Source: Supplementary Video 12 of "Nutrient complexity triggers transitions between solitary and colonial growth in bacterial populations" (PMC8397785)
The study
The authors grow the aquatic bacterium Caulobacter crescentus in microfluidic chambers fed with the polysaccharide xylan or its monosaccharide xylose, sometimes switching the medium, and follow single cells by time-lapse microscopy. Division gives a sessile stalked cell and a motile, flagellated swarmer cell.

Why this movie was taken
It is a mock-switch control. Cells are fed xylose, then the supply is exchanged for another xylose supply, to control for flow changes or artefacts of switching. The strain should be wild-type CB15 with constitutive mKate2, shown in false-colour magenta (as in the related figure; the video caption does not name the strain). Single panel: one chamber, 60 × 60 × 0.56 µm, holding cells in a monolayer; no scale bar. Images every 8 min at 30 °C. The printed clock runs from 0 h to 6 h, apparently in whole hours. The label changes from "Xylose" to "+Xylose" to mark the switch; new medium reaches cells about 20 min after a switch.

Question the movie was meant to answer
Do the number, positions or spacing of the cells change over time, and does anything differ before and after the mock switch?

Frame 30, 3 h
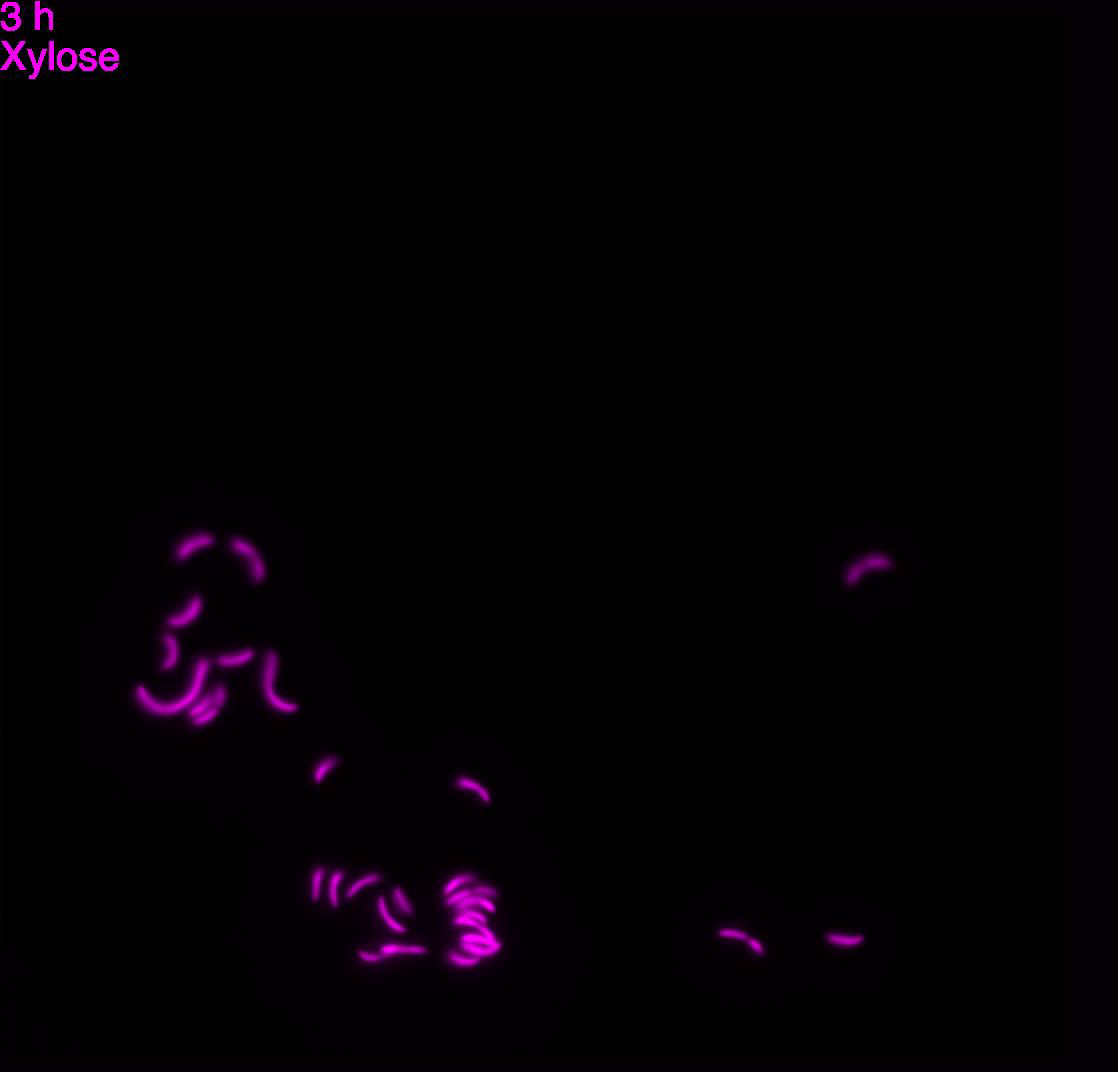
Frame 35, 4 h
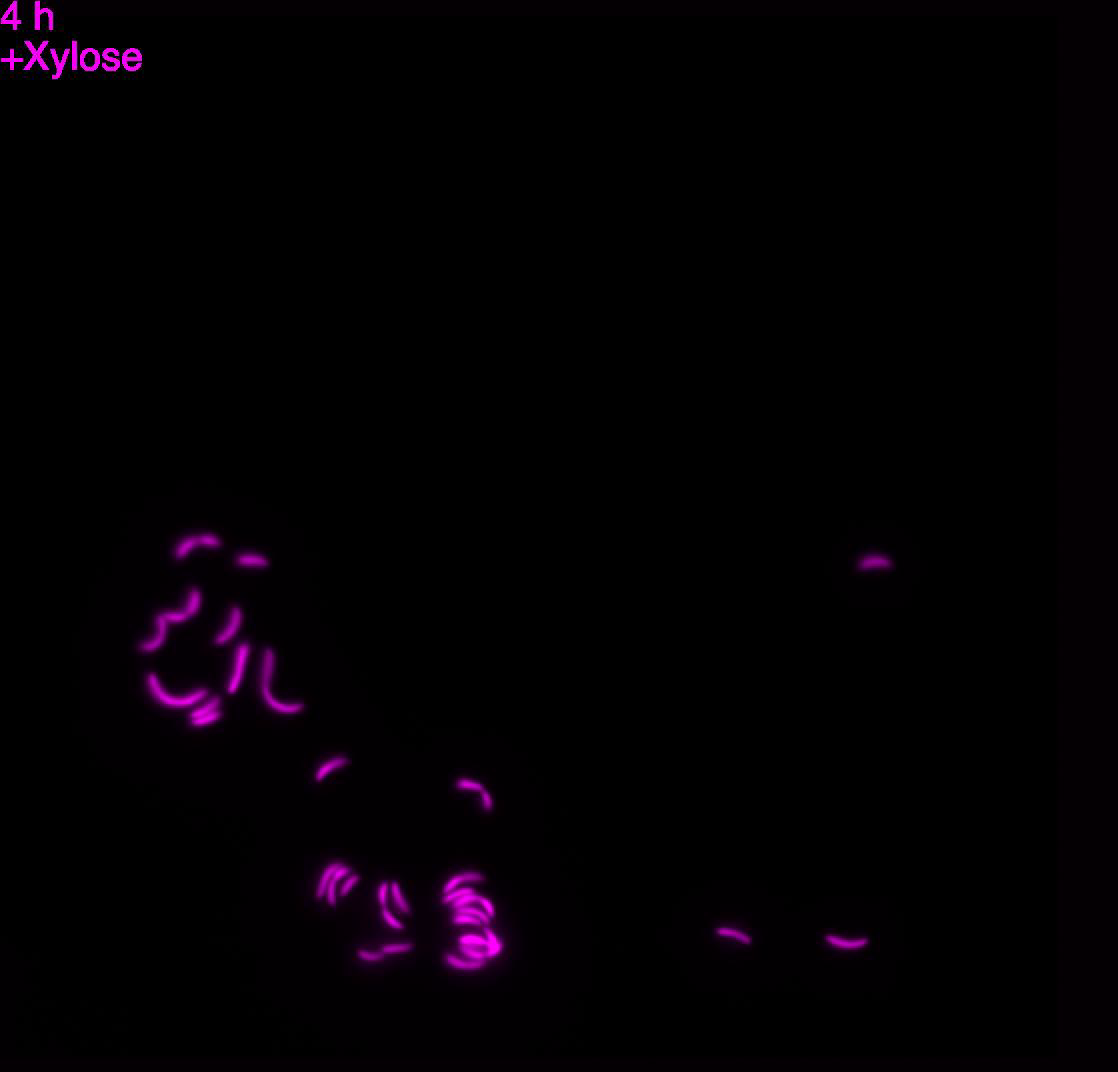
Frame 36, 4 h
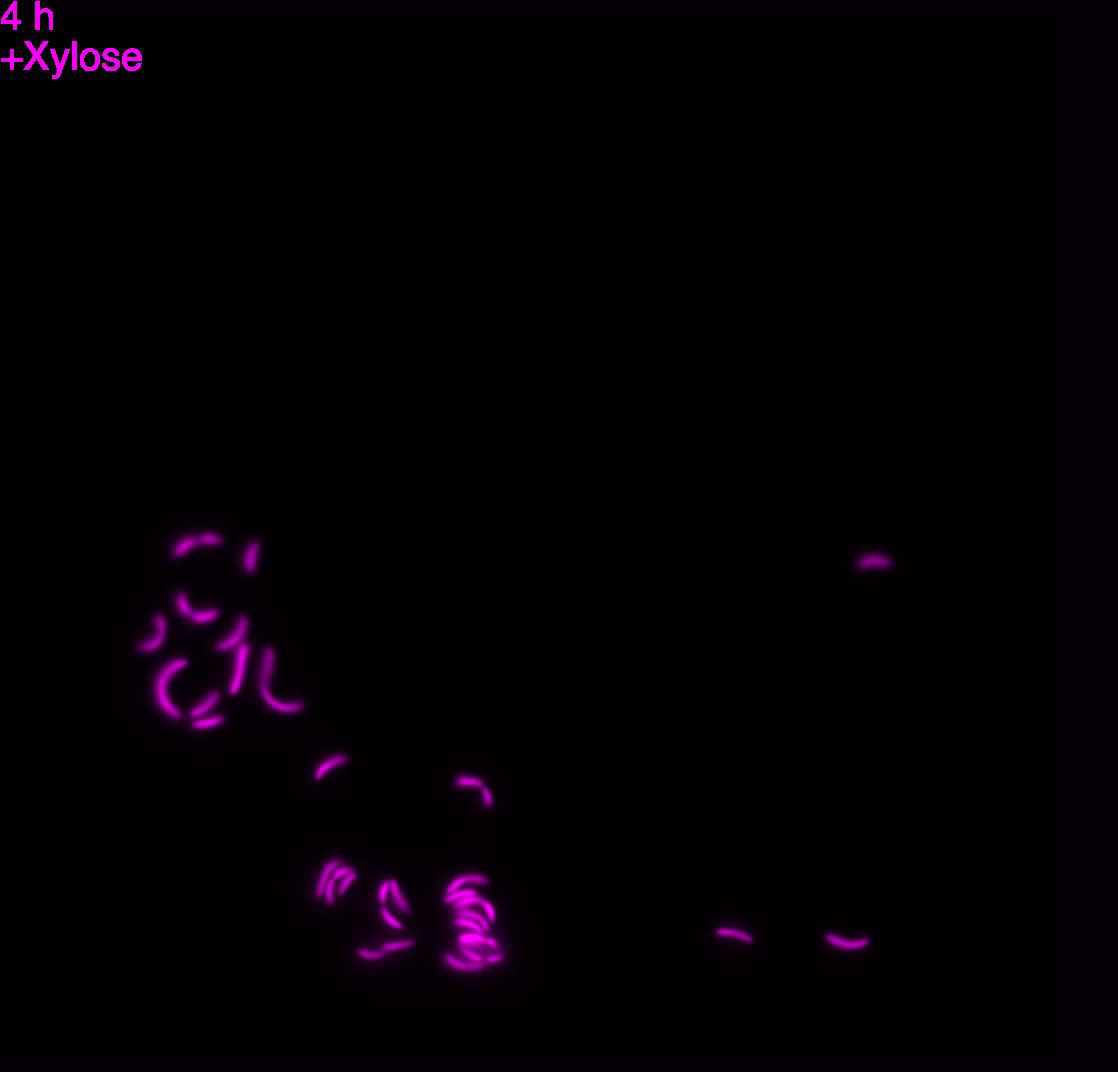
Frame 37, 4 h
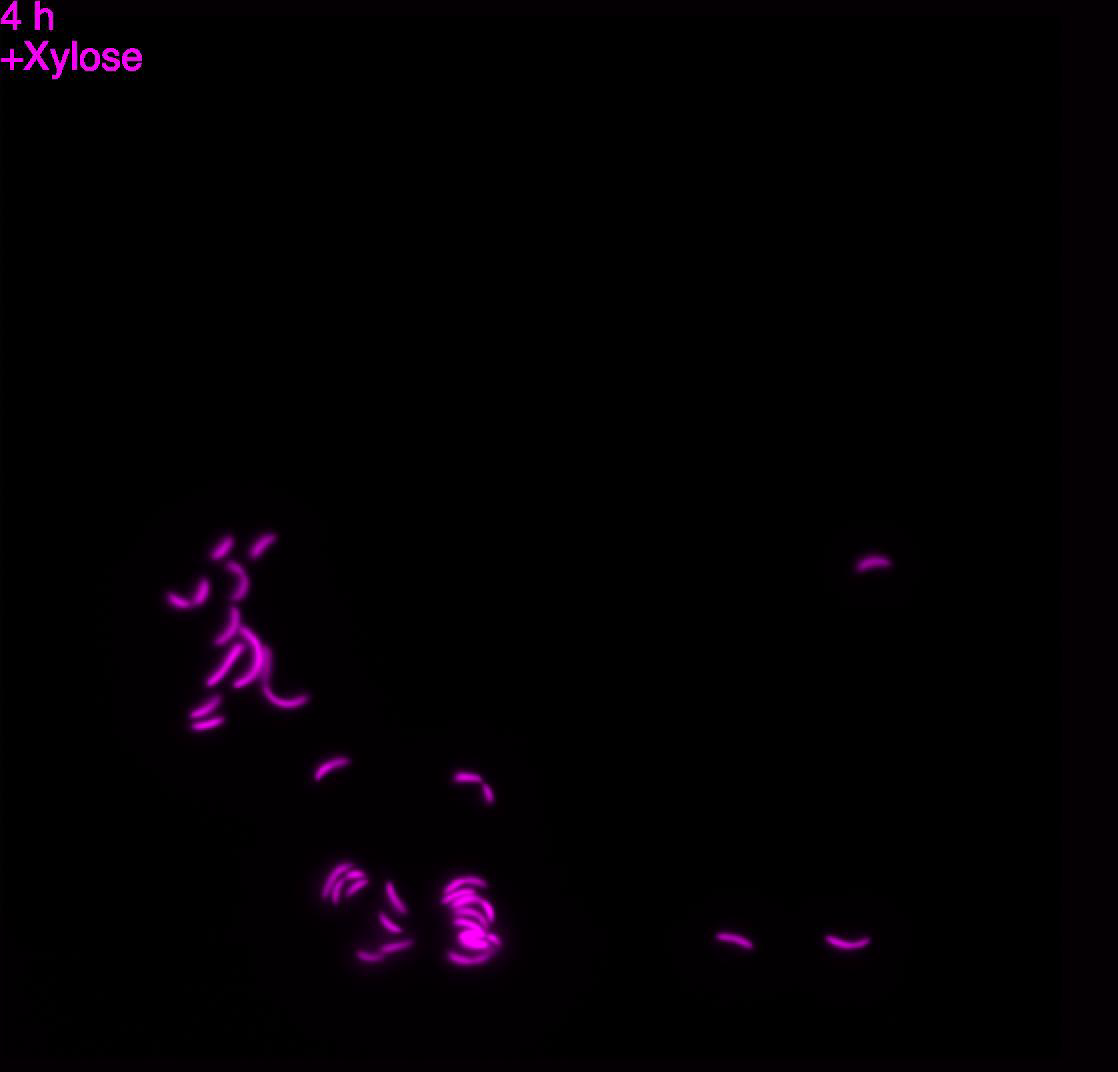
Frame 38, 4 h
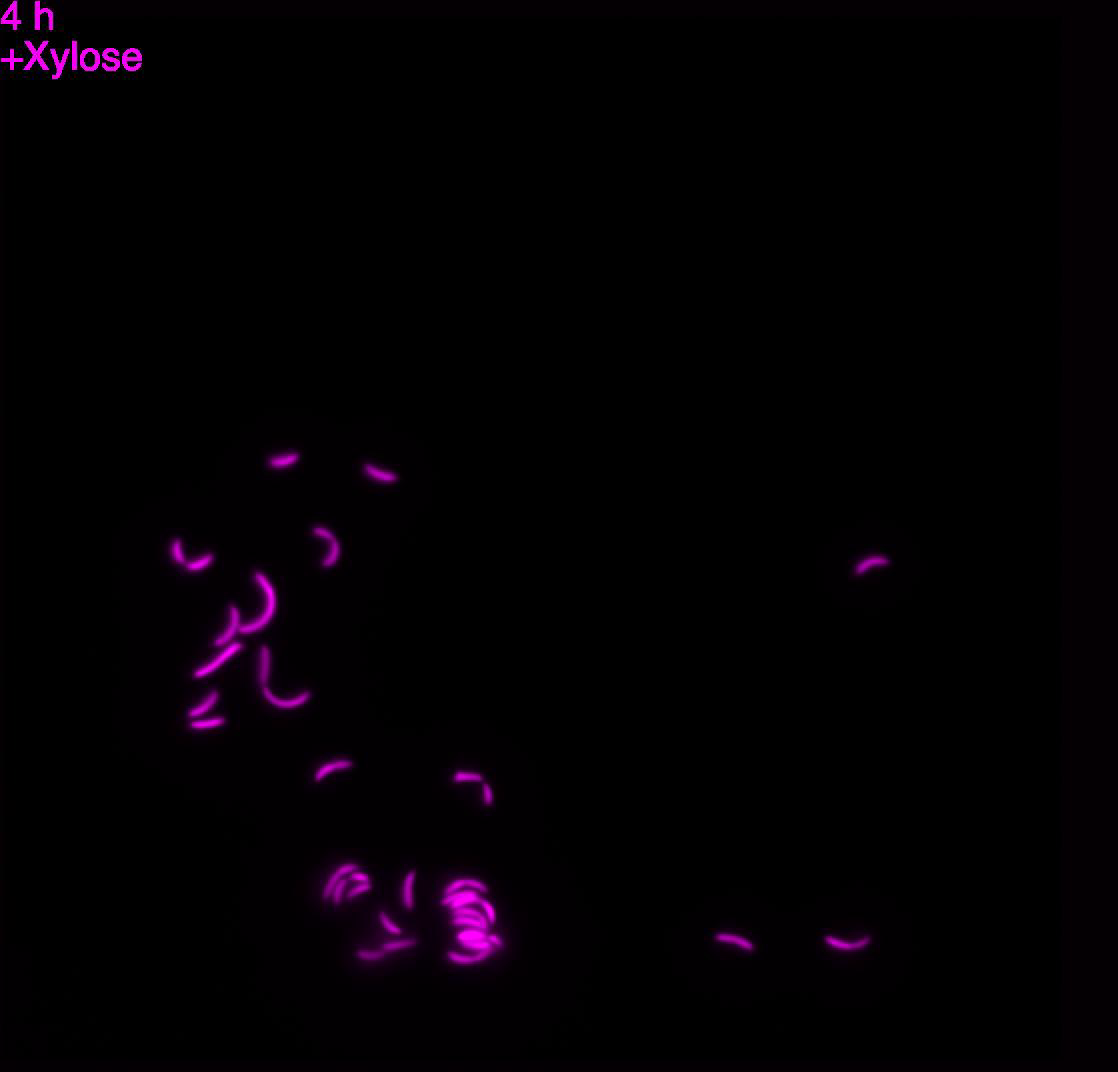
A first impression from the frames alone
Residents at different cycle phases all slow around the switch. The frames show the arched cell and one lower-edge cell releasing daughters near frames 9, 24 and 47 to 49, so the last interval is much longer. The other lower-edge cell also takes longer. The cell above the stack and the far cell lengthen very little after the exchange, and the short pair goes through the whole post-switch period without visible division. Cells both early and late in the cycle are affected, so a shared cause is plausible. I infer a supply interruption, cooler medium or cumulative light stress. The slowing could begin before frame 35, because the arched cell already seems to regrow slowly from about frame 25, which would clear the switch. For a control meant to show no effect, this matters.

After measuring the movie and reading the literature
Cells slow growth after a sham medium change
In one chamber used as a control, where bacteria were switched from one sugar supply to an identical one, all five single cells that could be measured lengthened more slowly (together at roughly 40% of their former rate) from about when the new medium should have arrived, for a reason that the movie cannot show.

This movie is a sham control: Caulobacter cells receive xylose and then another xylose supply, so growth should not change. The first reader saw lone residents take longer to divide near the exchange. That holds, for five cells in one chamber. Why is untested: no flow, temperature or chamber-height record exists, and there is no second xylose mock switch to examine.

Pooled over the five cells, length growth falls from 0.26 per hour before the exchange to 0.10 per hour in frames 38-48, and all five fall at the default setting. None of 27 earlier windows goes below 0.23. By eye, division intervals lengthen in four of five cells; the fifth shows the slowing only in its length.

Some measurements go the other way. Taken alone, only three of five cells break near the exchange. Cell area falls in four of five, and one cell's length does not slow at one of six settings. The crowded stack still spreads. The far cell pivots during the disturbance, so its identity is likely but not certain; without it the fall remains.

The timing corrects the first reader. The pooled rate is flat until frame 37 and the best break is frame 38-40. The label changes at frame 35, and medium takes about 20 min to arrive.

In an unswitched xylose movie the same comparison never gives such a fall: the ratio is at least 0.98 in twelve placements, against 0.38 here. Gradual ageing or light damage is therefore unlikely. A movie in which carbon was removed does show a fall at its label. Yet two of two other switch movies show no pause, so this is not a general effect of switching.

A temporary loss or change of supply is the simplest cause: the tubing was moved between syringes, and cells were displaced in frames 36-41. Continued growth of the stack and rising fluorescence in the slowed cells argue against complete starvation. Pressure on the shallow chamber, or a coincident temperature change, remain serious rivals.

The paper reports no behavioural change in control switches and plots a flat density. It gives no growth rate after a switch. The present result does not contradict its density claim. Growth stopping when flow stops is known in other bacteria. What is left is a technical warning: in this example control, growth was not steady.

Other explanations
1. Mechanical or pressure change (the shallow chamber settles or tilts when the line is opened): about 0.2. For: cluster rearrangement, far cell sharpening from 0.096 to about 0.13, fluorescence rising while length slows. Against: lower-right cell blurs instead; no height measurement. Untested.
2. Coincident event such as a temperature fluctuation: about 0.2. Cannot be excluded with one chamber; the clean Videos 10 and 11 lend it some weight.
3. Cumulative light stress or chamber age: about 0.05. Against: flat rate for 34 frames then a fall within a few; 3 of 3 cells in unswitched Video 2 keep dividing for 138 frames and speed up. Exposure in the two runs is unknown.
4. Focus or segmentation artefact: about 0.05. For: area does not slow in lower-right and one length setting misses it. Against: 4 of 5 intervals counted by eye lengthen; pooled result holds in 6 of 6 settings.
5. Slow newborn (G1) growth: about 0.03. Only 2 of 5 had just divided, and the same two did not slow after earlier divisions (far 0.287, stack-top 0.238).
6. Local crowding: about 0.02. The isolated far cell has the lowest rate after the switch.

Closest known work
Nearest, PMC13059767 (passages opened): P. aeruginosa and V. cholerae in channels stop growing when flow stops in nutrient-limited medium and resume on restart; simulated nutrients fall about 90% in 15-30 min. Same: slowing on loss of supply. Different: species, deliberate stop, far lower nutrients, flow known. Left as new here: only that 5 of 5 measured Caulobacter residents slowed in one published same-medium mock switch; the link to flow is not shown.
PMC5938360 (passages opened): E. coli in narrow PDMS channels slow or stop under mechanical stress and resume on release. Different: no medium switch; stress from colony growth.
PMC11474046 (passages opened): Caulobacter G1 slowdown; tied to cell cycle, not to a common clock time.
PMC3073932, PMC10723716 (abstracts in search only): Caulobacter under carbon starvation.
PMC8397785 (source, opened): same control, density only.
Searches in checks returned no report of slowing in a same-medium mock switch; that is a limited search.

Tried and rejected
Onset near frame 25: pooled rate flat to frame 37. Age or imaging alone: 12 of 12 computable Video 2 placements have ratio 0.98 or more; Video 2 does grow slowly in its first 20-30 frames, so rates can change without a switch, but upwards. A general switch pause: Video 10 gives 0.295 in frames 13-18, then 0.359 and 0.364 (label frame 17); Video 11 colony area gives 0.291 before, 0.270 and 0.289 around, 0.253 after (label frame 35). Sensitivity check: Video 13 colony area goes from 0.205 to -0.069 per h at its no-carbon label, frame 171, though cells leaving also lower area. Cell-cycle stage. Blur. Not measurable: short pair and stack cells singly. First crops of the lower-edge and far cells were misplaced and replaced in a check.

